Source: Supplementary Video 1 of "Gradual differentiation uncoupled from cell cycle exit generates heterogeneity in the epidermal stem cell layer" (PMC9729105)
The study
The authors use two-photon imaging of ear skin in living, anaesthetised adult mice, with single-cell RNA sequencing, to study how stem cells in the basal layer of the epidermis differentiate and leave that layer.

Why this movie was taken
Some basal cells already express the differentiation marker keratin 10 (K10), and their behaviour had not been followed closely in real time. The movie follows one such cell in unwounded skin. Green is the K10 reporter (K10rtTA; pTRE-H2BGFP, doxycycline-induced): histone H2B-GFP, seen in the nucleus or chromatin of cells in which the K10 promoter has been active. Red is cell membrane (mem-tdTomato); blue is dermal extracellular matrix (second harmonic signal). A white line separates two views of the same cell: the lower is a side (xz) view; the caption also calls the upper one xz, but it appears to be an en face (xy) view. The printed clock runs from 0 to 88 min over 12 frames, so about 8 min apart. Scale bar 5 µm.

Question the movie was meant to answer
What does a K10-reporter-positive basal cell do over about an hour and a half, and what happens to its position in the tissue and its reporter signal?

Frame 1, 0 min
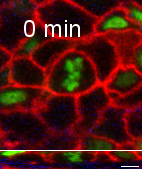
The basal layer of mouse ear epidermis is a single sheet of keratinocytes resting on a basement membrane above the collagen-rich dermis. Its cells either divide to maintain the sheet or differentiate, detach and move up to build the barrier. Keratin 10 marks commitment to differentiation and is classically associated with suprabasal cells that have left the cell cycle. This movie tests how strictly those states are separated, by following a basal cell whose K10 promoter has already been active. Because H2B-GFP is stable and incorporated into chromatin, the reporter records past as well as current promoter activity, and also displays the chromosomes.

The central cell is already in mitosis, so K10 promoter activity has not barred it from dividing. Its H2B-GFP lies in condensed, lumpy chromosome masses, while reporter-positive neighbours have smooth, oval interphase nuclei of varying brightness, mixed among reporter-negative cells. Its membrane has rounded up, as expected when the mitotic cortex stiffens. The chromosomes form an irregular band across the cell, not yet a tight plate, suggesting prometaphase or early metaphase. In side view they lie just above the dermal collagen signal, placing the cell in the basal layer. Whether it will complete division, and where any daughters will settle, remains open.

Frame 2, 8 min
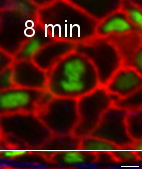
The cell is still in mitosis before anaphase. Its chromosomes remain one connected mass, with no separated sister sets and no cleavage furrow. The mass has not tightened into a plate: it is broader across its short axis than 8 min ago, roughly 6 instead of 4.5 µm, and its outline is uneven, with a broad bar across one end. Microtubules are probably still moving chromosomes toward the spindle equator, and a rocking or tilted plate, or a slightly different optical section, could also broaden it. The spindle checkpoint presumably holds off anaphase until every kinetochore is properly attached. This frame is smoother overall, so some of the apparent merging of the lumps may come from the imaging, but smoothing alone would not widen the mass this much.

The cortex stays rounded among neighbours whose junctional outlines hardly change, so the epithelium accommodates the division without visible rearrangement. In side view the chromatin still sits just above the dermal collagen, so the cell has not left the basal layer while in mitosis.

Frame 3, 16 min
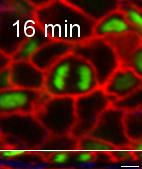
The K10-reporter-positive cell has entered anaphase, so K10 promoter activity did not stop it from passing the spindle checkpoint. Within these 8 min the single chromosome mass has become two roughly parallel sister sets, about 6-7 µm apart and close to opposite sides of the cortex. Underneath, the anaphase-promoting complex has presumably triggered separase to cut cohesin, letting the spindle pull the sisters apart. The wide gap suggests mid to late anaphase, but no cleavage furrow is visible, so the daughters still share one cytoplasm.

The division axis lies in the plane of the epithelium: in side view both sets sit at about the same height, just above the dermal collagen. This orientation favours two basal daughters rather than one pushed upward, though daughters can still move later. Both sets carry strong H2B-GFP, as expected for a histone distributed with the chromosomes; their brighter signal probably reflects compaction or focus rather than new K10 transcription.

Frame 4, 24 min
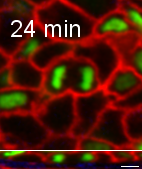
The K10-reporter-positive cell has moved through late anaphase and begun cytokinesis. Its sister chromatid sets have drawn further apart, from about 6.5 to 8 µm between centres, and each has become a smoother, more compact bar near the opposite cortex. This is probably spindle elongation (anaphase B) with the chromatin compacting before nuclei re-form. Most of the separation had already happened by 16 min.

Midway between the sets, the membrane now dips inward on one side, while the opposite side shows at most slight flattening and thickening. This is the early cleavage furrow, presumably driven by a RhoA-activated actomyosin ring positioned by the spindle midzone. The adjoining neighbours stay in contact with the indenting membrane, so the sheet remains sealed. No membrane yet separates the daughters.

In side view both chromatin sets remain level, just above the dermal collagen, so the division is still within the basal plane.

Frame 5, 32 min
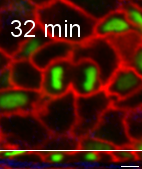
The K10-reporter-positive cell is now well into cytokinesis. Its furrow closes from both sides: the edge that was nearly flat at 24 min has folded inward, and the opposite notch has deepened. The remaining cytoplasmic bridge has narrowed from roughly 8 to 5 µm, consistent with a constricting actomyosin ring, though no membrane yet separates the daughters.

The sister chromatin sets have moved further apart, from about 8 to 9 µm, probably through continued spindle elongation and the daughters' own separation. They remain compact bars with no sign of decondensation, so interphase nuclei have not yet re-formed.

The neighbours' membranes follow the furrow inward, forming a bright wedge on one side without visible gaps. In other epithelia, adherens junctions transmit the ring's pull to neighbours this way, and that probably applies here.

In side view both sets still lie just above the dermal collagen, so both prospective daughters remain basal.

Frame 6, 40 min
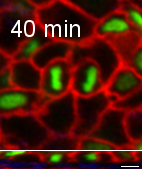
The K10-reporter-positive cell has divided its cytoplasm: within 8 min the roughly 5 µm bridge has been replaced by a continuous membrane between two rounded daughters. Side view agrees, with membrane signal now between the chromatin sets where there was none. The actomyosin ring has presumably constricted to a midbody. A thin intercellular bridge could persist unseen, so I would call this furrow closure, not abscission.

The daughters now face each other along a shared border several µm long, with neighbours meeting them only at its ends. New adherens junctions are probably forming there, keeping the sheet sealed.

Chromatin separation has almost stopped, at about 9.5 µm after a gain of only about 0.3 µm, suggesting spindle elongation is essentially finished. Both sets remain compact and strongly H2B-GFP-positive, one slightly more tilted, so nuclear re-expansion lags behind furrow closure.

Both daughters still lie just above the dermal collagen: this K10-reporter-positive cell has produced two basal daughters, at least initially.

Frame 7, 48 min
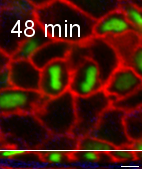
The two daughters have settled into a slower phase of mitotic exit. Their chromatin sets remain about 9.5 µm apart, unchanged since 40 min, which supports the earlier reading that spindle elongation is finished. Each set is still a dense, curved bar, no thicker than 8 min ago, and not an oval nucleus. Nuclear envelopes may already be assembling around the chromatin, but H2B-GFP cannot show this, and there is no measurable decondensation.

The main change is at the daughters' shared border, where the membrane signal is broader and more wedge-shaped near one end. Membrane delivery, junction assembly or neighbour membrane held in the former furrow could each explain this, as could a slight change in focal plane. Abscission still cannot be judged.

Both daughters remain partly rounded and level just above the dermal collagen, so neither has begun to leave the basal layer. Both also keep strong reporter signal, as expected for inherited, stable H2B-GFP.

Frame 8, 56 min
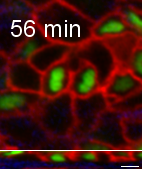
The two daughters are probably still in telophase, with nuclei only beginning to re-form. Each chromatin bar looks thicker and more oval, about 2.9 instead of 2.3 µm at half its brightness, but lobed and without the smooth outline of neighbouring nuclei. Decondensation and nuclear import would swell the chromatin like this. However, neighbouring reporter-positive nuclei and membranes have dimmed and more dermal collagen signal appears, so the plane probably sits slightly deeper, and I would not yet call this convincing nuclear expansion. One daughter dims more than the other, but this general loss of signal makes a focus change likelier than reporter loss.

The nuclei also appear closer together, about 8.7 instead of 9.5 µm between centres. Relaxation after spindle disassembly could explain this, as could the deeper plane.

A small dark profile lies between the daughters at one end of their border, as dark as the cytoplasm of the adjoining reporter-negative cell, favouring a neighbour wedged into the former furrow. In side view, both nuclei remain level, just above the dermal collagen, so both daughters are still basal.

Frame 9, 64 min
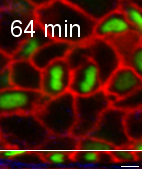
The daughters are progressing slowly through mitotic exit. The surrounding tissue is again as sharp as at 48 min, so those two moments compare well: each chromatin body is still a narrow bar, one with a slight waist, but it has thickened slightly, from about 2.3 to 2.5-2.6 µm at half its brightness. This is probably early decondensation, with nuclear envelopes formed and nuclear import just starting, though H2B-GFP shows neither directly. Over the same 16 min the centres have drawn together from about 9.5 to 9.1 µm, as expected if the spindle is disassembling and the rounded daughters are relaxing toward each other. The much thicker, closer look at 56 min was largely the deeper plane.

The daughters remain separated by a continuous shared border. At one end, the dark profile in the former furrow now looks broader and possibly continuous with an adjacent reporter-negative cell, supporting a neighbour wedged there.

In side view, both strongly H2B-GFP-positive daughters stay level just above the dermal collagen, so neither has begun delaminating about 24 min after furrow closure.

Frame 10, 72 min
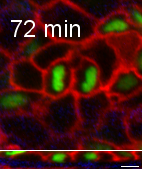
The two daughters are in a slow stretch of mitotic exit, and little has changed. Their chromatin remains elongated and indented, about 2.7 µm wide at half its brightness. One body has lost some of its waist, but neither has the oval form of neighbouring interphase nuclei. The centres are about 9 µm apart or slightly less, which continues the gentle approach seen at 64 min. Nuclear import and chromatin decondensation are probably under way, but the expansion over these 8 min is too small to separate from a change in focus.

The shared border looks thinner and more even than at 64 min, perhaps as the new junction matures. However, the plane seems slightly deeper, because more collagen signal shows through, and this could also explain the thinner border. The neighbour profile in the former furrow is now hazier, so wedging there remains tentative.

Several reporter-positive neighbours dim by roughly a third or more in this plane, while one daughter stays as bright and the other dims only slightly, which fits nuclei sitting low in the epithelium. The side view agrees: both still lie just above the dermal collagen, with no sign of delamination or reporter loss.

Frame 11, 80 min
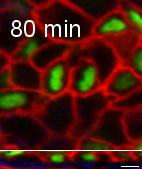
The two daughters are re-forming their nuclei, slowly but measurably. Each chromatin body has a smoother outline and is about 2.8 µm wide at half its brightness, against 2.3 µm at 48 min in a comparable plane. Interphase neighbours do not swell over that time, so this is probably real decondensation and nuclear import, although neither body yet matches their broad ovals. One is now a clear kidney shape, with its hollow facing the sister cell. Their centres have also drawn in to about 8.7 µm, nearly 1 µm less than at furrow closure, while the neighbours keep their spacing. The daughters have probably relaxed toward each other as the spindle disassembled, or their nuclei have moved within them.

Reporter-positive neighbours have brightened again while the collagen signal has faded, so their dimming at 72 min reflected a deeper plane and not a change in K10 promoter activity.

The daughters keep a distinct shared border about 40 min after furrow closure. At one end it splits around the dark profile, which again seems to open toward a reporter-negative neighbour, so wedging there regains some support.

In side view both daughters, still strongly H2B-GFP-positive, lie just above the dermal collagen, with no sign of delamination.

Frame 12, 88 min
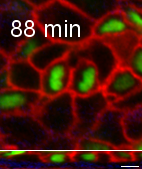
The two daughters end the movie still rebuilding their nuclei, with little change over these 8 min. Each chromatin body is about 2.9 µm wide at half its brightness and lobed, and the second now also shows a shallow indentation facing its sister. Their centres remain about 8.7 µm apart. Chromatin is probably loosening as nuclear import proceeds, but neither nucleus has reached the broad oval of interphase neighbours. In other intravital imaging of mouse back and ear skin, dividing basal cells likewise passed through paired, inwardly concave chromatin masses in telophase, some of them later becoming ellipsoid (PMC5033459), so this shape looks ordinary. A reporter-positive neighbour dims as collagen signal appears around it, which suggests a local focus change, not K10 shutdown.

The shared border persists, and side view places both strongly H2B-GFP-positive daughters just above the dermal collagen about 48 min after furrow closure. This cell therefore activated the K10 promoter, divided within the basal plane and left two basal daughters: early differentiation and division can coexist. Because H2B-GFP is stable and inherited, its retention does not prove ongoing K10 transcription. Whether the daughters later delaminate or divide again lies beyond this recording.

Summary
Mouse epidermis renews from a basal sheet whose cells divide or differentiate and move up. Here, a basal cell with past or ongoing K10 promoter activity completes division inside that sheet. At 0-8 min it is rounded, with condensed chromosomes that have not yet tightened into a plate. By 16 min the sister chromatids have separated in the plane of the epithelium, presumably after the spindle checkpoint was satisfied. The cleavage furrow dips in at 24 min, deepens from both sides at 32 min and has closed by 40 min, probably driven by an actomyosin ring. Neighbours keep contact with the furrow, so the sheet shows no gaps.

From 48 to 88 min the daughters rebuild their nuclei slowly: the dense bars thicken from about 2.3 to 2.9 µm at half brightness but stay lobed and more compact than interphase neighbours. The strong swelling at 56 min was partly a focus change. The centres draw back together from about 9.5 to 8.7 µm, probably as the spindle disassembles and the daughters relax. Both daughters inherit strong H2B-GFP and stay just above the dermal collagen.

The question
This K10-reporter-positive basal cell divides and leaves two reporter-positive daughters in the basal layer. The movie answers this clearly for one cell: 0 min shows mitosis, 16-24 min planar chromosome separation, 40 min two cells, and the side views through 88 min show both daughters basal, at a steady height above the dermis and below a flattened reporter-positive nucleus in a higher layer nearby. K10 promoter activity is therefore compatible with division, and this division did not itself carry a daughter upward. The planar axis is typical: in other imaging of ear epidermis, over 90% of basal divisions lay within 20° of the basement membrane (PMC5033459).

The movie answers only partly on the reporter. H2B-GFP is retained, but it is stable and inherited, so current K10 transcription is unknown. The movie cannot show how common such divisions are, or whether the daughters later delaminate.

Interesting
1. *A neighbour may wedge between the daughters.* A profile as dark as neighbouring cytoplasm occupies one end of the former furrow, faintly from about 40 min and clearest at 64 and 88 min. In most frames the weakest membrane around it faces an adjacent reporter-negative cell, so division may alter who touches whom. Confidence is moderate, because focus shifts. Mosaic membrane labelling with finer z-stacks would test it.

2. *Nuclei re-form slowly.* About 48 min after furrow closure both remain compact, with indentations facing each other. This may be normal for skin: other intravital work saw paired, inwardly concave telophase chromatin in back and ear epidermis, and followed one back-skin cell through presumed telophase for about 2 h (PMC5033459). A K10-related delay, cool skin, or an effect of imaging or H2B-GFP is not excluded. I am fairly sure of the compactness but not its cause. Comparing K10-negative divisions, with import and lamin reporters, would help.

3. *Reporter-positive neighbours differ in brightness.* This could reflect time since K10 activation, dilution by earlier divisions, or uneven doxycycline induction. The difference is clear, though depth contributes. A short-lived K10 reporter with lineage tracking, or K10 RNA staining of the same cells, could separate these.

